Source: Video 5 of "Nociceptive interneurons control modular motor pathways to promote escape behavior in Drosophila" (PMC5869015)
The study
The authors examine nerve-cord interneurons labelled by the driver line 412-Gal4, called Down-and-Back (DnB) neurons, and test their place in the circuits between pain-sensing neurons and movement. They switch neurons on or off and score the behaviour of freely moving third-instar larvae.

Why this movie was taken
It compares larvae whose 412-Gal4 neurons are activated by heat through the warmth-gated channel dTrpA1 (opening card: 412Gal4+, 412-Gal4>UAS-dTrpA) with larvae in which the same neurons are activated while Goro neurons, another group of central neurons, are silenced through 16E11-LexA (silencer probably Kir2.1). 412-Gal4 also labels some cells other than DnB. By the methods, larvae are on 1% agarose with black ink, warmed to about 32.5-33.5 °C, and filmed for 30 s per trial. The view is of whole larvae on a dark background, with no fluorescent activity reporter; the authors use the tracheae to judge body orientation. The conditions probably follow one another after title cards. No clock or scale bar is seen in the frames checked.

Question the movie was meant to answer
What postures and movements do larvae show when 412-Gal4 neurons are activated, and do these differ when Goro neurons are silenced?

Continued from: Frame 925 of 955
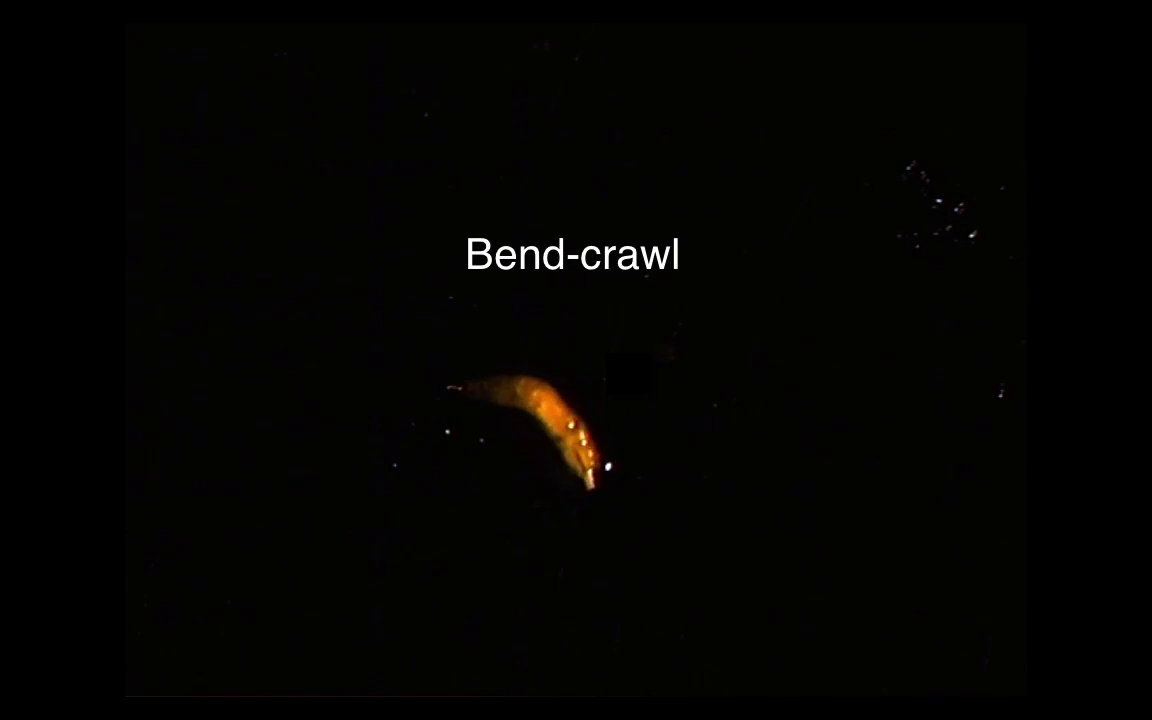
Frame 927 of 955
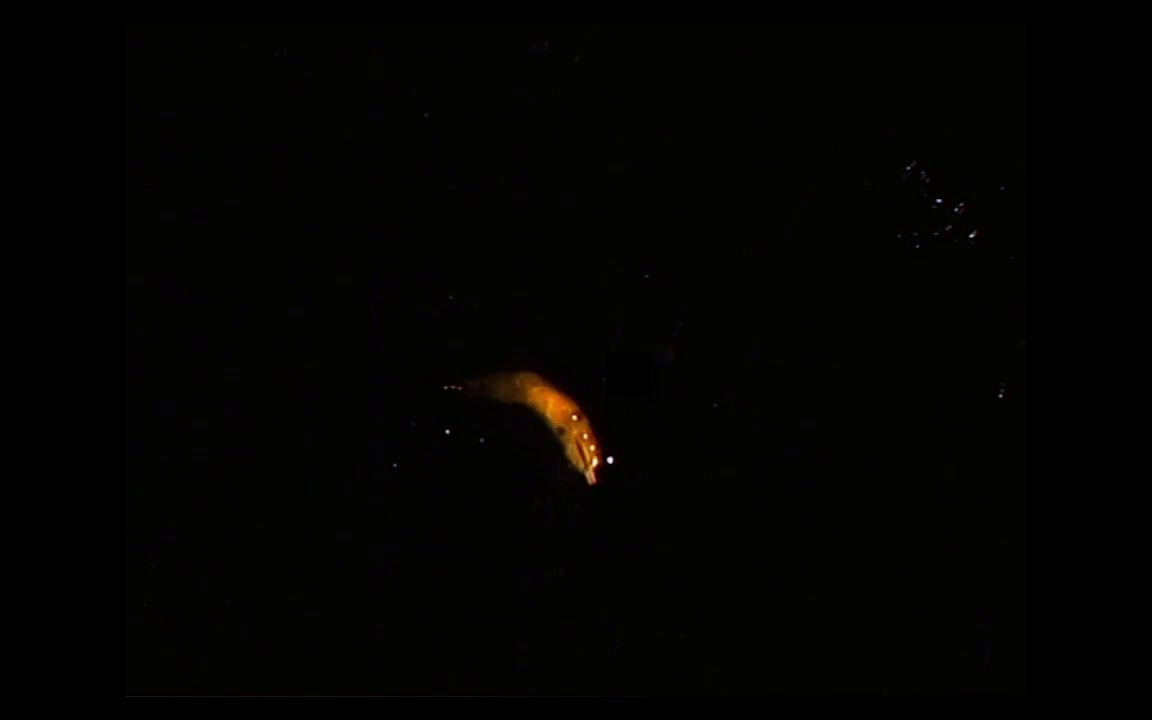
The presumed Goro-silenced larva continues its forward start: the head reaches slightly farther past the fixed specks, while the tail shifts a little forward too. The rear may be starting to follow the front, as posterior segments do early in a forward crawling wave. However, the step is only a few percent of body length and could be the end of the tail swing, so a full wave is still not shown. The shallow arc persists, so some one-sided contraction driven by the 412-Gal4 neurons probably remains.

The rear also settles with its back facing the camera. The gap between the tracheal trunks is sharp, the two spiracles lie side by side, and a dark round patch now shows near each flank, where only the convex side had a clear one. This completes the small turn that brought the trunks up from the concave edge after the tail swing; it is part of a twist, not a roll. The "Bend-crawl" label has gone with no change in behaviour.

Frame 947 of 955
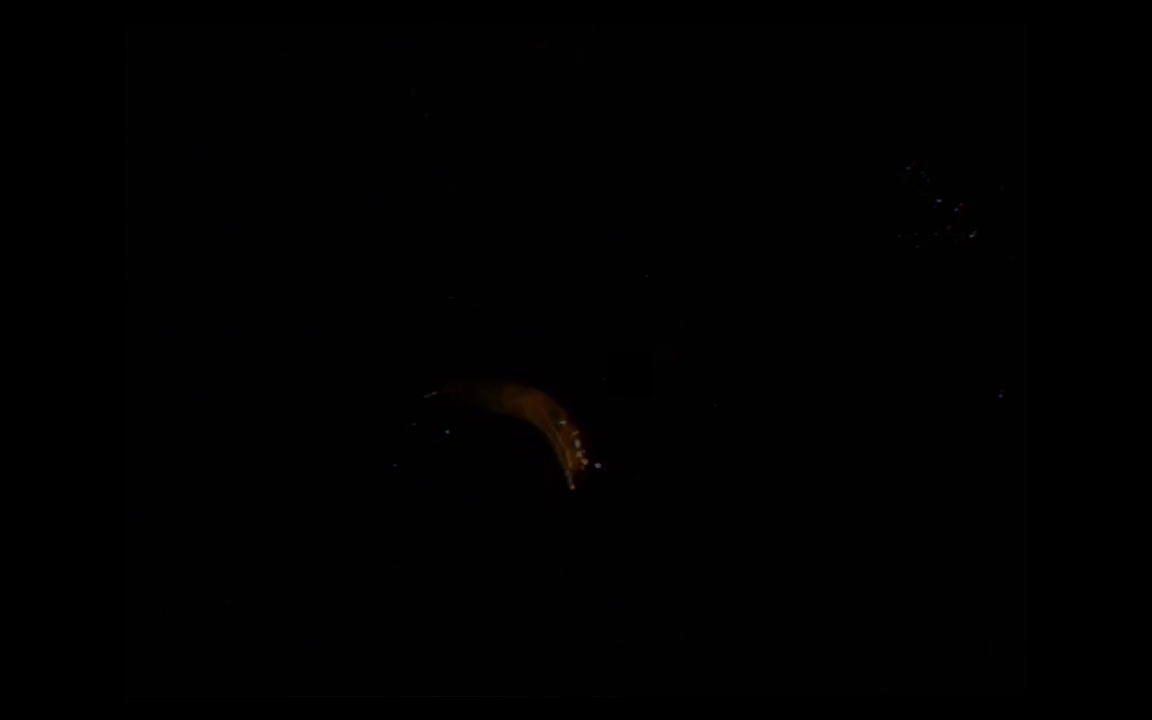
The presumed Goro-silenced larva keeps moving while still bent. Early on, its mid-body and tail shift quickly toward the concave side, then drift more slowly as the head continues to advance past fixed specks. Head and tail each move by roughly a tenth of body length, but the distance between them barely changes and the tail moves more across its own axis than along it. This is therefore not a clean peristaltic wave, and my suggestion that the rear was starting one is only weakly supported.

With that sideways shift the rear turns partly about its long axis. The tracheal trunks slide from the middle to the concave side, the dark patch on that flank disappears beneath the edge while the opposite one comes up into view, and the spiracles close from a side-by-side pair to a single thin line. The back is turning into the concavity as the body moves that way, the same sense as in the Goro-intact larva, so this may be a fragment of a roll mixed with residual bending and locomotor output. It could also be a passive tilt as the tail is dragged sideways. No full turn follows before the clip fades.

The clip thus ends with displacement, a persistent bend and a partial turn. Movement remains possible with Goro silenced, but neither a complete crawling stride nor a complete roll is shown.

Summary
Warmth should open dTrpA1 and depolarise the 412-Gal4 neurons, bypassing nociceptor input; segmental muscles then shape the response. No neural activity was recorded, and timing can be given only in frames.

The Goro-intact larva was nearly straight at frame 151. By about 175 it had curled into a tight C, and by 221 it had rolled about two turns, with its back turning into the concavity, while travelling sideways by at least half its length. Its muscles were probably contracted along one flank, with that contraction passed around the body as it turned, as muscle imaging has shown for rolling larvae (PMC13615696).

After the Kir2.1 card (frames 251–391), a Goro-silenced larva deepened a shallow bow into a hook (395–445), turning a fraction of the way about its long axis at 409–419 and then stopping. It stayed bent until its clip faded before frame 783, adjusting its head without rolling away. The authors labelled it "Bend only".

A second larva, presumably the same genotype, began in an even C (783) and turned partly about its long axis by 809. Labelled "Bend-crawl", it loosened and reached forward by 925 while its rear twisted to and fro, and was still bent at 947. No complete crawling wave was shown.

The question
The movie answers partly. With Goro intact, 412-Gal4 activation accompanied a tight C and about two full rolls with sideways travel (frames 151–221). With Goro silenced, both larvae bent and made only partial turns: one held its bend (395–783), and the other moved forward (783–947). Bending can therefore occur despite Goro silencing, and rotation can begin, but sustained rolling is missing; this fits Goro promoting rolling downstream of, or parallel to, the 412-Gal4 neurons.

These are selected examples, with one activated larva and probably two silenced ones. No unheated, Kir2.1-only or dTrpA1-free controls appear here, silencing is unverified, and DnB neurons cannot be separated from other 412-Gal4 cells. In the paper's Video 2, an unactivated larva at 32 °C stays straight. In the same video the authors also label larvae "Bend only" and "Bend-crawl" when 412-Gal4 activation is restricted to the nerve cord, with no Goro silencing named, so these outcomes are not unique to Goro loss and their frequencies matter.

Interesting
1. Both silenced larvae turned partly while bent (409–419, 797–805, 931–947), and the last turn came with a sideways shift in the same sense as the Goro-intact roll. Rotation may be started without Goro but not carried round, possibly through a Goro-independent route, which is known for other rolling pathways (PMC13615696); incomplete silencing or passive twisting could also explain it. Confidence is moderate to high for the turns and low for the cause. Tracking the tracheae at higher magnification, while confirming Goro silence electrophysiologically, would test this.

2. The "Bend only" larva adjusted its front segments while its mid-body stayed flexed (453–783). Anterior and mid-body muscles may receive partly separate drive. Confidence is moderate for the movement and low for the cause. Calcium imaging of muscles, or activation of 412-Gal4 neurons in selected segments, could test it.

3. The second larva advanced its head while still curved, and its tail moved mostly sideways (809–947). Bending and locomotor drives may overlap instead of switching cleanly. Confidence is moderate for the posture and low for the mechanism; an exploratory head sweep is possible. Longer recordings through cooling, with motor neuron imaging in isolated nerve cords, could show whether both programs run together.

